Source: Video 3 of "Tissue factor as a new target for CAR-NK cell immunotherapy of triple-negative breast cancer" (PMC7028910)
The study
The author engineers the human natural killer line NK92MI, already carrying the Fc receptor CD16, with a chimeric antigen receptor (CAR1) whose binding domain is the human factor VII light chain, a ligand of tissue factor. The cells are tested against triple-negative breast cancer cells in culture and in mice.

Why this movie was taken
It is a live-imaging co-culture of NK-CAR1 cells with breast cancer cells, probably the mouse line 4T1 (from the order in the text; human MDA-MB-231 is the other line used). Whether the CAR is the monomer or dimer form is not stated. Cancer cells were seeded at 1,000 per well overnight, then NK cells added at 10:1. Green is presumably GFP, encoded by the CAR lentivirus under a separate promoter, so it marks transduced NK cells, not the CAR itself; grey is the transmitted-light image. Single panel, IncuCyte, one frame every 2 h, clock from day 0, 0:00 to day 3, 4:00. Scale bar 300 µm; field 1.70 x 1.27 mm.

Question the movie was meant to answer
What happens to the cancer cells and the NK cells over about three days together?

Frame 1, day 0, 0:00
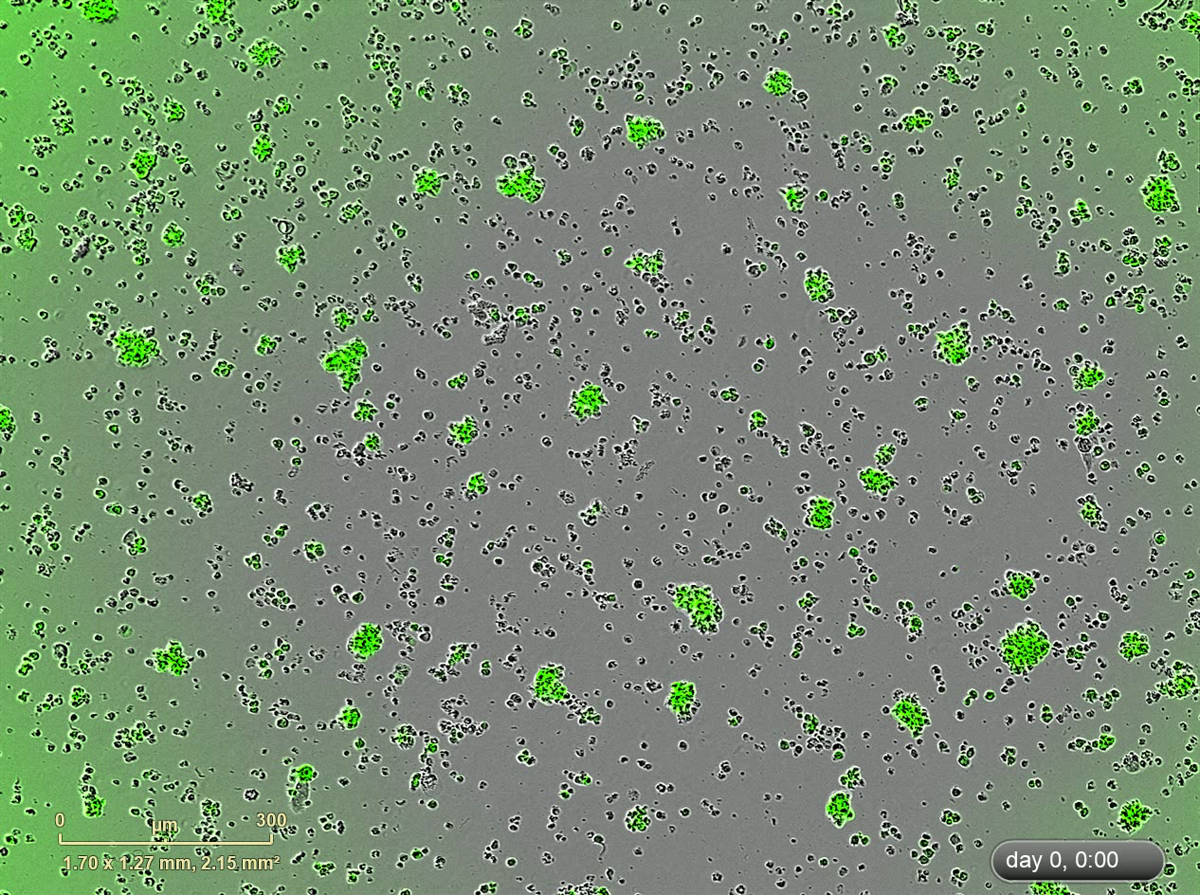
This is a contest between suspended killer cells and adherent tumour cells. NK92MI cells make their own IL-2, so they survive and divide without added cytokine, and lines of this family normally grow as loose floating clumps. CAR1 displays the factor VII light chain, which should dock onto tissue factor on a cancer cell and trigger release of perforin and granzymes at the contact. NK92 cells also kill through native activating receptors, and CD16 needs antibody to engage, so killing here could not be credited to the CAR alone. If the targets are 4T1, the human ligand must also recognise mouse tissue factor.

At the start, NK cells dominate, as a 10:1 ratio predicts: small round cells lie scattered singly and in short chains, with dozens of compact clusters among them. GFP is strongest in the clusters, partly because cells are stacked there; many single cells look dim or negative, so they may be untransduced or simply too faint, and the glow toward the edges is uneven background. Cancer cells are sparse. A few larger, flatter or tapered cells, one directly beneath a GFP-positive cluster, are probably attached targets already being contacted. Whether any are dying cannot be judged yet.

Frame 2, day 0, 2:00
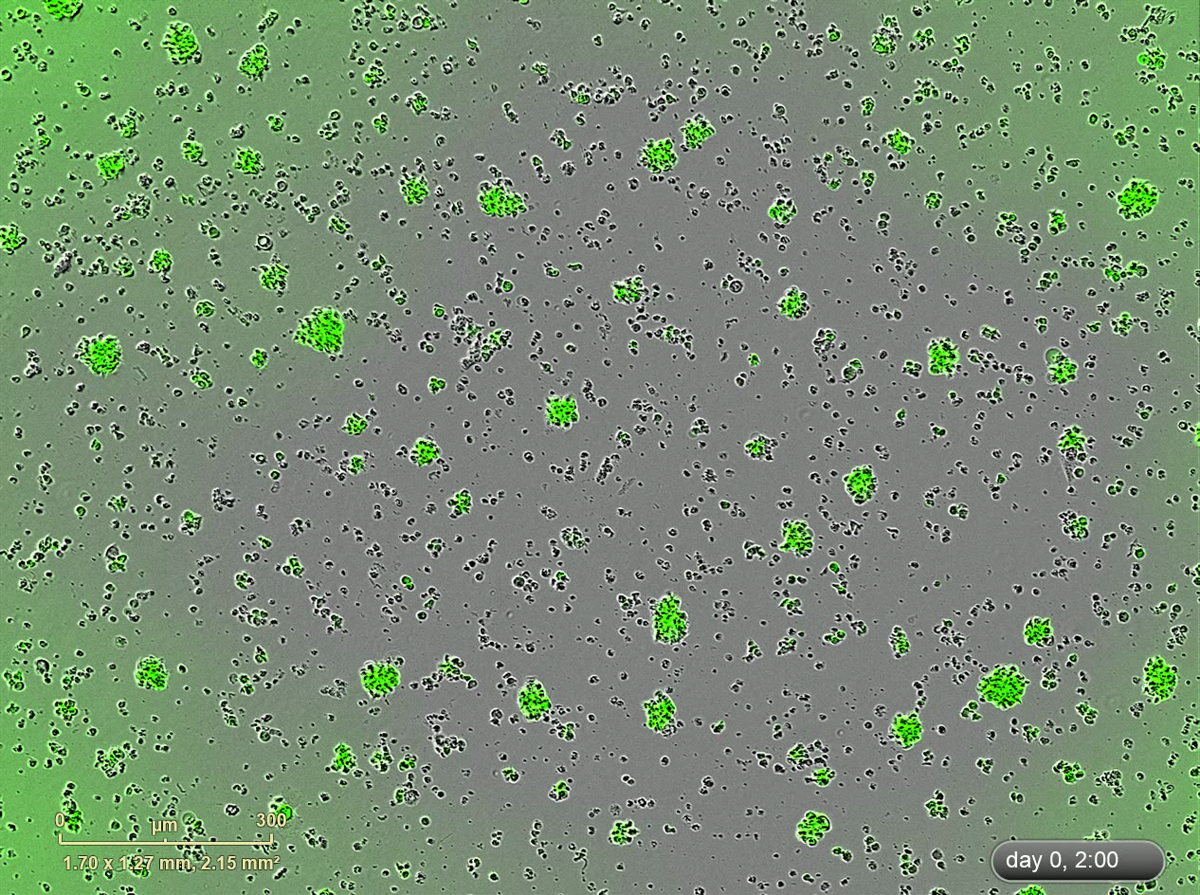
The NK cells are in a search-and-aggregate phase. Clusters keep their identity but become more compact, with ragged or lobed clumps drawing into rounder ones, as expected when cells that stick to one another maximise contact, perhaps helped by adhesion molecules such as LFA-1 and ICAM-1. Several clusters have moved tens of micrometres relative to the attached cells, in differing directions, so they are loosely held; settling and currents could contribute alongside crawling. Two hours is too short to credit proliferation.

The flatter, tapered cells keep their places relative to one another, which supports reading them as adherent cancer cells. Next to one of them, more GFP-positive NK cells have gathered, and the tapered target seen earlier still has its NK cluster on top. These are plausible early conjugates, but chance encounters or tissue factor-independent adhesion would look the same. One smooth, thin-walled balloon touches a cluster near the right side, so a cell there may be swelling and dying, but its origin, tumour or NK, is not visible. No target has clearly rounded, blebbed or detached, so contact is visible but killing of a target is not.

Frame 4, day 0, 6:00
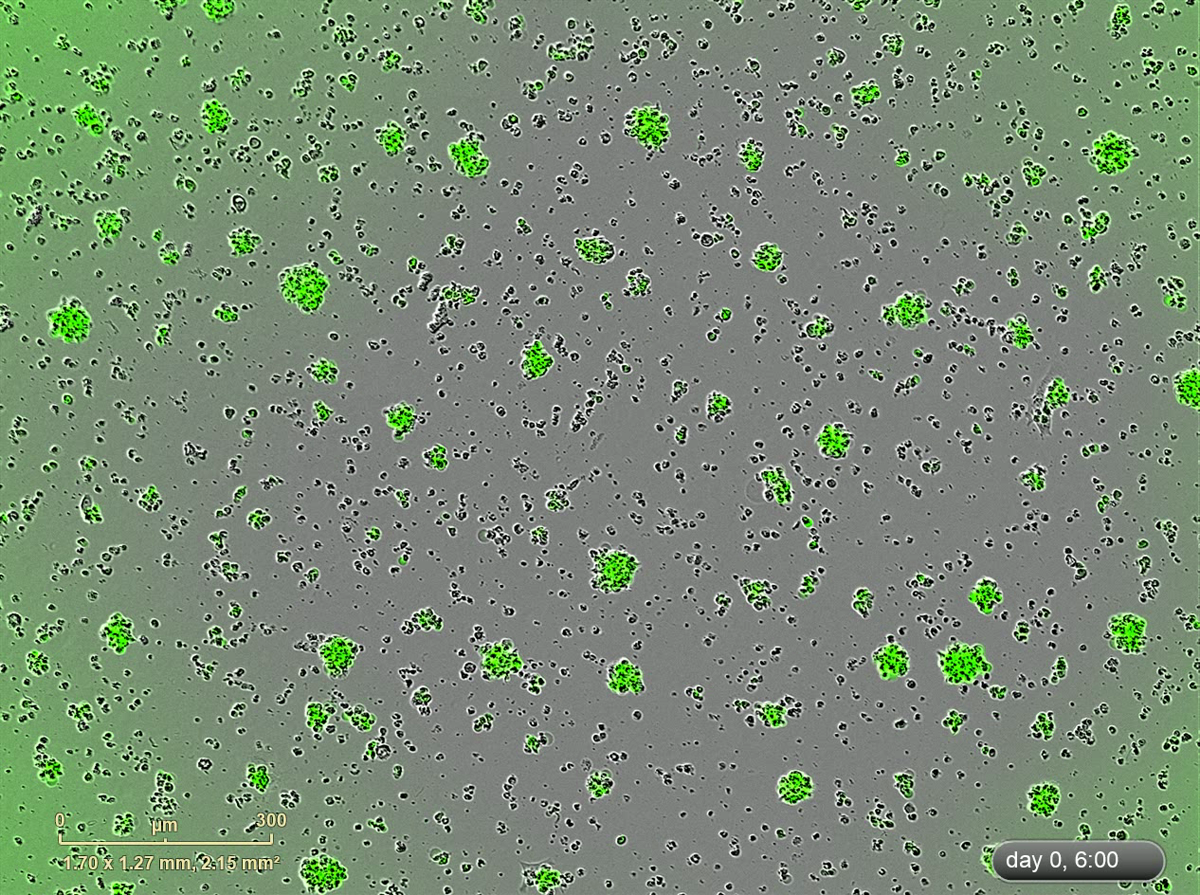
The NK cells are still consolidating, now by fusing whole clusters: two neighbouring GFP-positive clusters merge into one by 4:00 and remain joined at 6:00, while another pair closes to roughly two-thirds of its former spacing. Crawling and cell–cell adhesion could drive this, with fluid drift helping. Growth of individual clusters therefore need not mean division.

A second balloon-like swelling now lies beside an NK cluster. It is large, smooth and thin-walled, stands out at 4:00 and is fainter by 6:00, as if a swollen cell had lost its contents. Perforin pores can cause such osmotic swelling, but spontaneous necrosis could too, and the balloon's origin, tumour or NK, is not visible.

The tapered target remains attached beneath its NK cells and looks broader, with processes still extended. Four hours of visible association have therefore not detached it, and contact alone is not proof of a lethal synapse.

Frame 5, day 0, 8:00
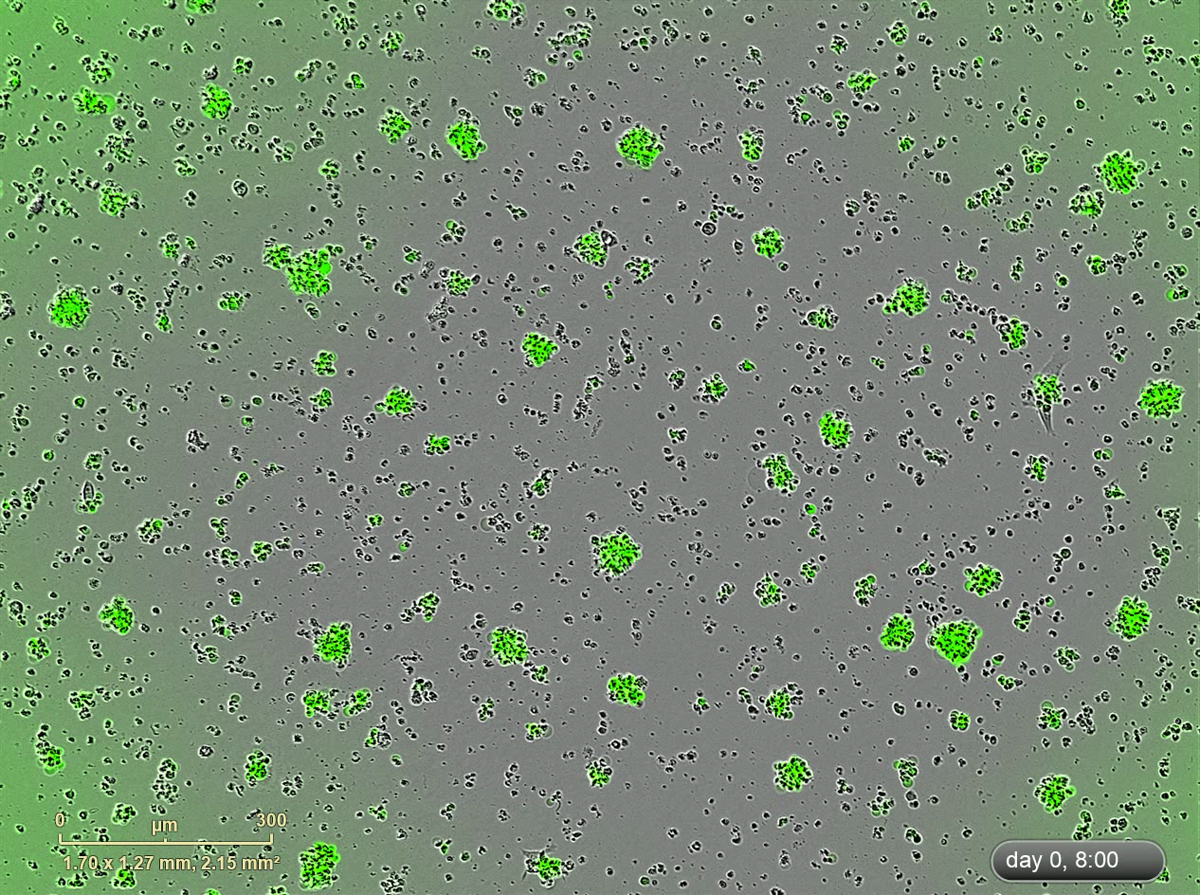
The NK population is still assembling by fusion. In the upper left of the culture, a small GFP-positive cluster, well separated at 6:00, now abuts its larger neighbour as a distinct lobe, so adhesion has begun but the two have not yet rounded into one. Two other neighbouring pairs have drawn closer without joining. NK crawling and sticky contacts remain the likely drivers, with drift contributing.

The tapered target is the more informative cell. Its NK cluster, off to one side at 6:00, now sits over its middle, while the cell's processes stand out on both sides and one looks longer and sharper. It is still attached and spread after eight hours, so NK cells can adhere to a target and shift over it without promptly killing it. Low tissue factor, a weak synapse or mostly CAR-negative contacts could all explain this.

The balloon beside one cluster persists as a faint outline, consistent with an emptied ghost but not proof of lysis. No target has clearly detached.

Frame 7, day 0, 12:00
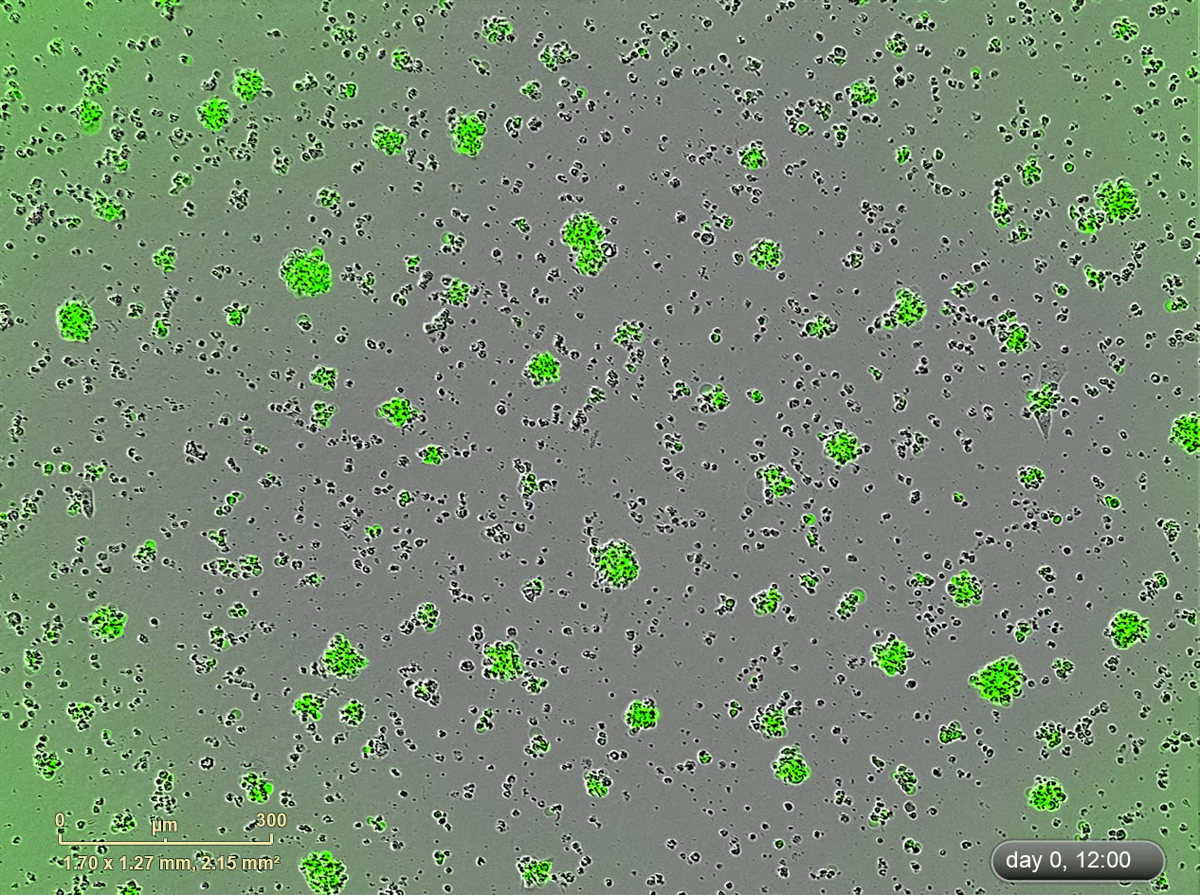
The NK cells continue to coalesce, and the pair that abutted at 8:00 has rounded into one compact GFP-positive cluster by 12:00, a slow, liquid-like process expected when mobile, mutually adhesive cells rearrange. In the upper middle, a large cluster travels roughly 100 µm in two hours to meet a smaller one, and they form a two-lobed body by 12:00. Elsewhere, two neighbouring clusters move apart, so approach does not guarantee fusion; drift probably contributes to both movements.

Smooth, GFP-filled balloons appear on at least two small clusters: one is present by 10:00 and larger at 12:00, and another, near the left side, persists through the same hours. Retained GFP suggests swollen NK cells whose membranes still hold protein, so the earlier colourless balloon cannot be assumed to be a lysed tumour cell.

Three attached targets are holding out under NK cells after twelve hours. The tapered one stays spread beneath its cluster. A second, near the left side and gripped by a small NK group since the start, is now longer and flat enough to show internal detail. A third, near the lower edge, shows less of its processes than at 10:00, but fine spikes still project from beneath its NK cluster, so partial retraction or covering fits better than death.

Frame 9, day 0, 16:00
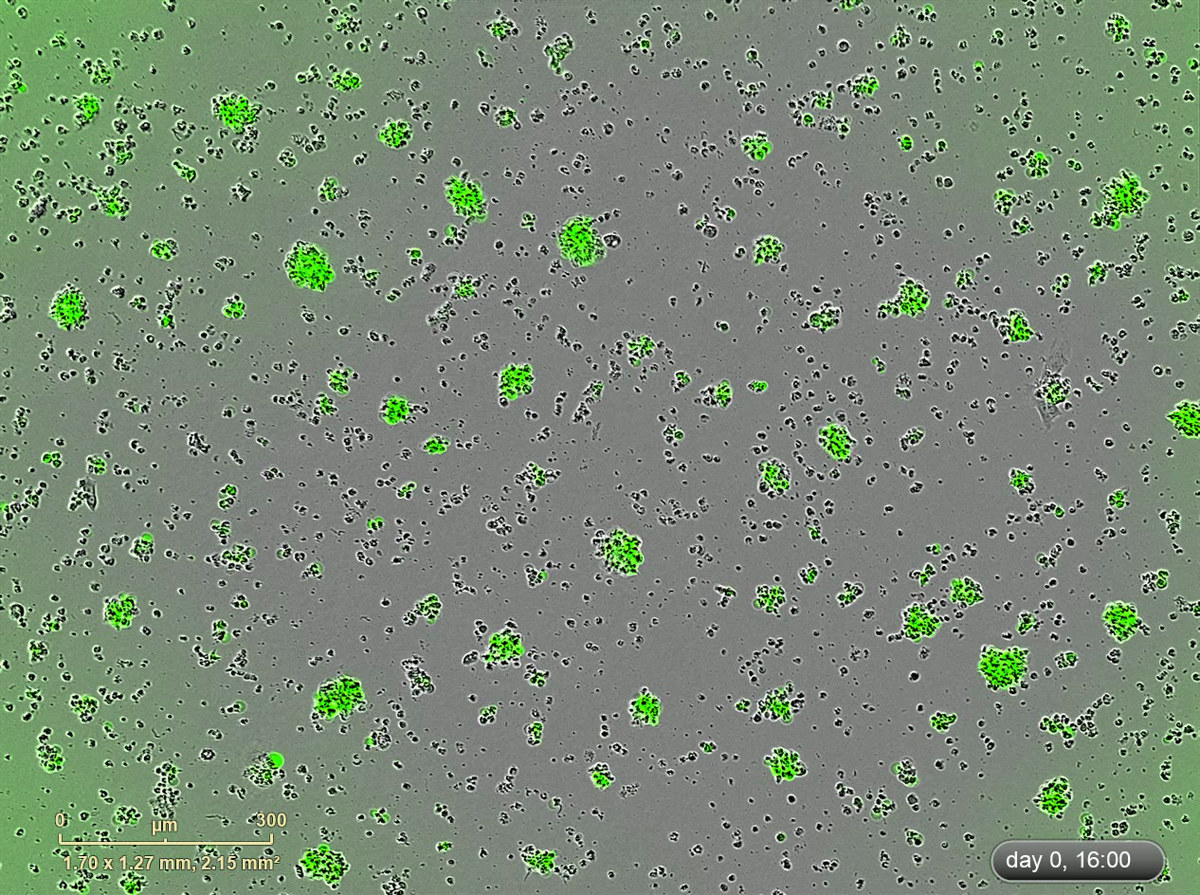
The NK cells are still fusing into fewer, larger bodies. The two-lobed cluster in the upper middle rounds up by 16:00, a pair of similar-sized clusters in the upper left becomes one, and in the lower left a large cluster apparently takes in two small neighbours within the first two hours. Adhesion keeps pulling them together, so cluster size still says little about division.

Some NK cells are probably dying. One GFP-filled balloon persists at 14:00 but is gone by 16:00 while its cluster remains, as expected if a swollen cell ruptured and released its GFP, though detachment is possible. Another, near the left side, is still intact at 16:00, and a bright, smooth GFP sphere protrudes from a cluster in the lower left, perhaps a further swelling cell.

The attached targets hold. The tapered one is still spread at sixteen hours, with two broad, faint processes, so it looks flat rather than contracted; GFP over it has dropped by more than half since 14:00, which means brighter NK cells left, dimmed or moved out of focus. The lower-edge target again shows thin processes at its NK cluster's margin, so it had not died by noon. The left-hand target keeps its outline beside a now GFP-poor NK group.

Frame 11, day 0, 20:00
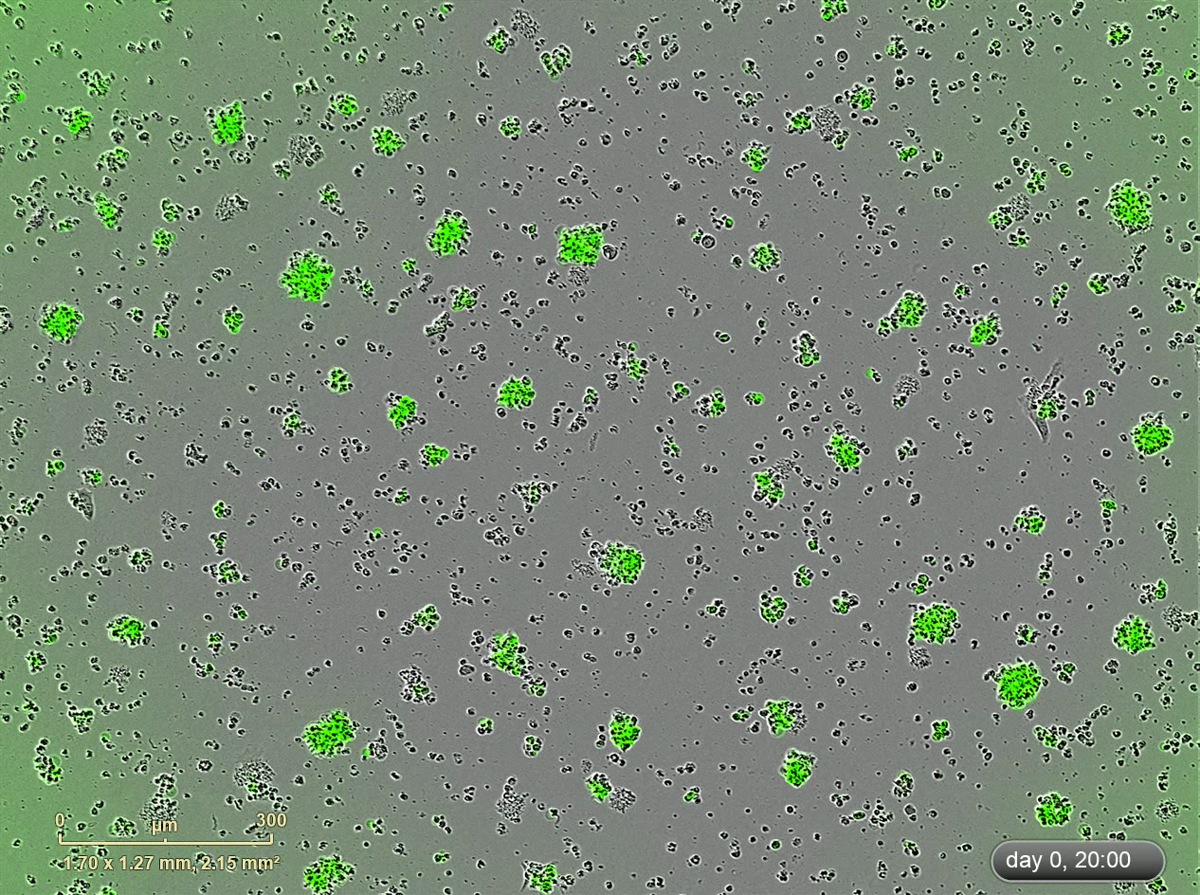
Granular bodies now appear across the culture. From about 18:00, and clearly by 20:00, a dozen or more GFP-poor bodies, roughly 40 µm across and made of particles finer than NK cells, lie between the cells and against several GFP-positive clusters. Cells breaking into apoptotic bodies could look like this, whether tumour or NK: the lower-left cluster that bore the GFP-filled sphere at 16:00 loses the sphere by 18:00 and is a granular patch by 20:00. But several bodies enlarge between 18:00 and 20:00, which growing colonies of a small microbe would also do, so their origin is open. Near-synchronous onset hints at a shared cause.

Surviving NK clusters keep fusing: two neighbours in the lower right are one body by 18:00 and more compact by 20:00, with a granular body beside it.

The tapered target remains attached, now narrower and sharper-edged, with granular material next to its NK cells. It may be contracting, but it has not detached, so I would not count it as killed.

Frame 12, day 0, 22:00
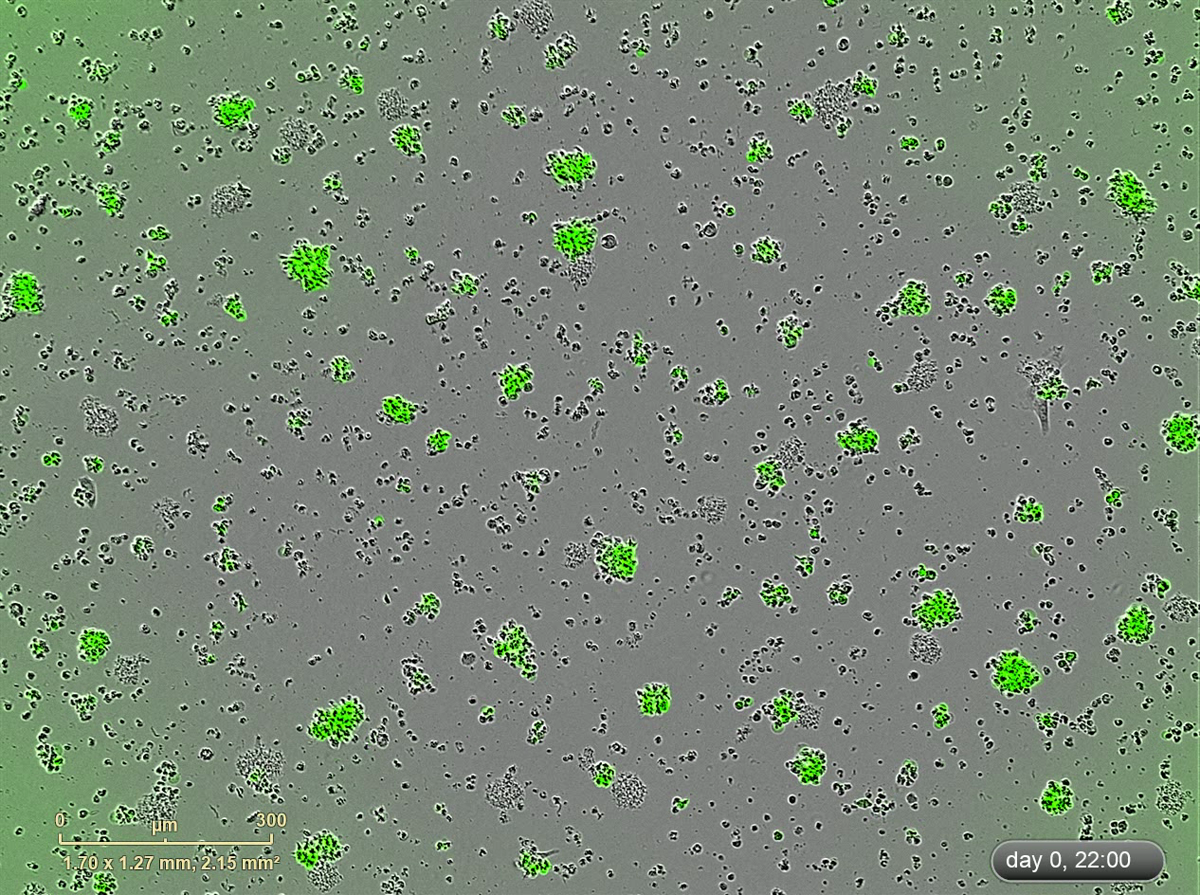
The granular bodies are expanding, which argues against single dying cells as their source. At 22:00 most are broader and fuller, and many now exceed 50 µm. A patch at the left of the culture has filled out into a rounded disc, while fresh material appears beside a small GFP-positive cluster nearby. Simple fragmentation of single cells should not keep adding area, so apoptotic bodies look less likely. Disintegrating multicellular clumps could spread this way, but so could colonies of small dividing cells, including a yeast-like contaminant; these frames cannot identify them.

The bodies mostly hold their places, whereas one large NK cluster seems to travel nearly 200 µm between frames, probably with help from fluid drift. Other NK clusters keep strong GFP even while touching granular bodies, so there is no general NK collapse.

The tapered target keeps its lower process, but its upper end is now covered or replaced by granular material. That may be injury, though overgrowth could look the same.

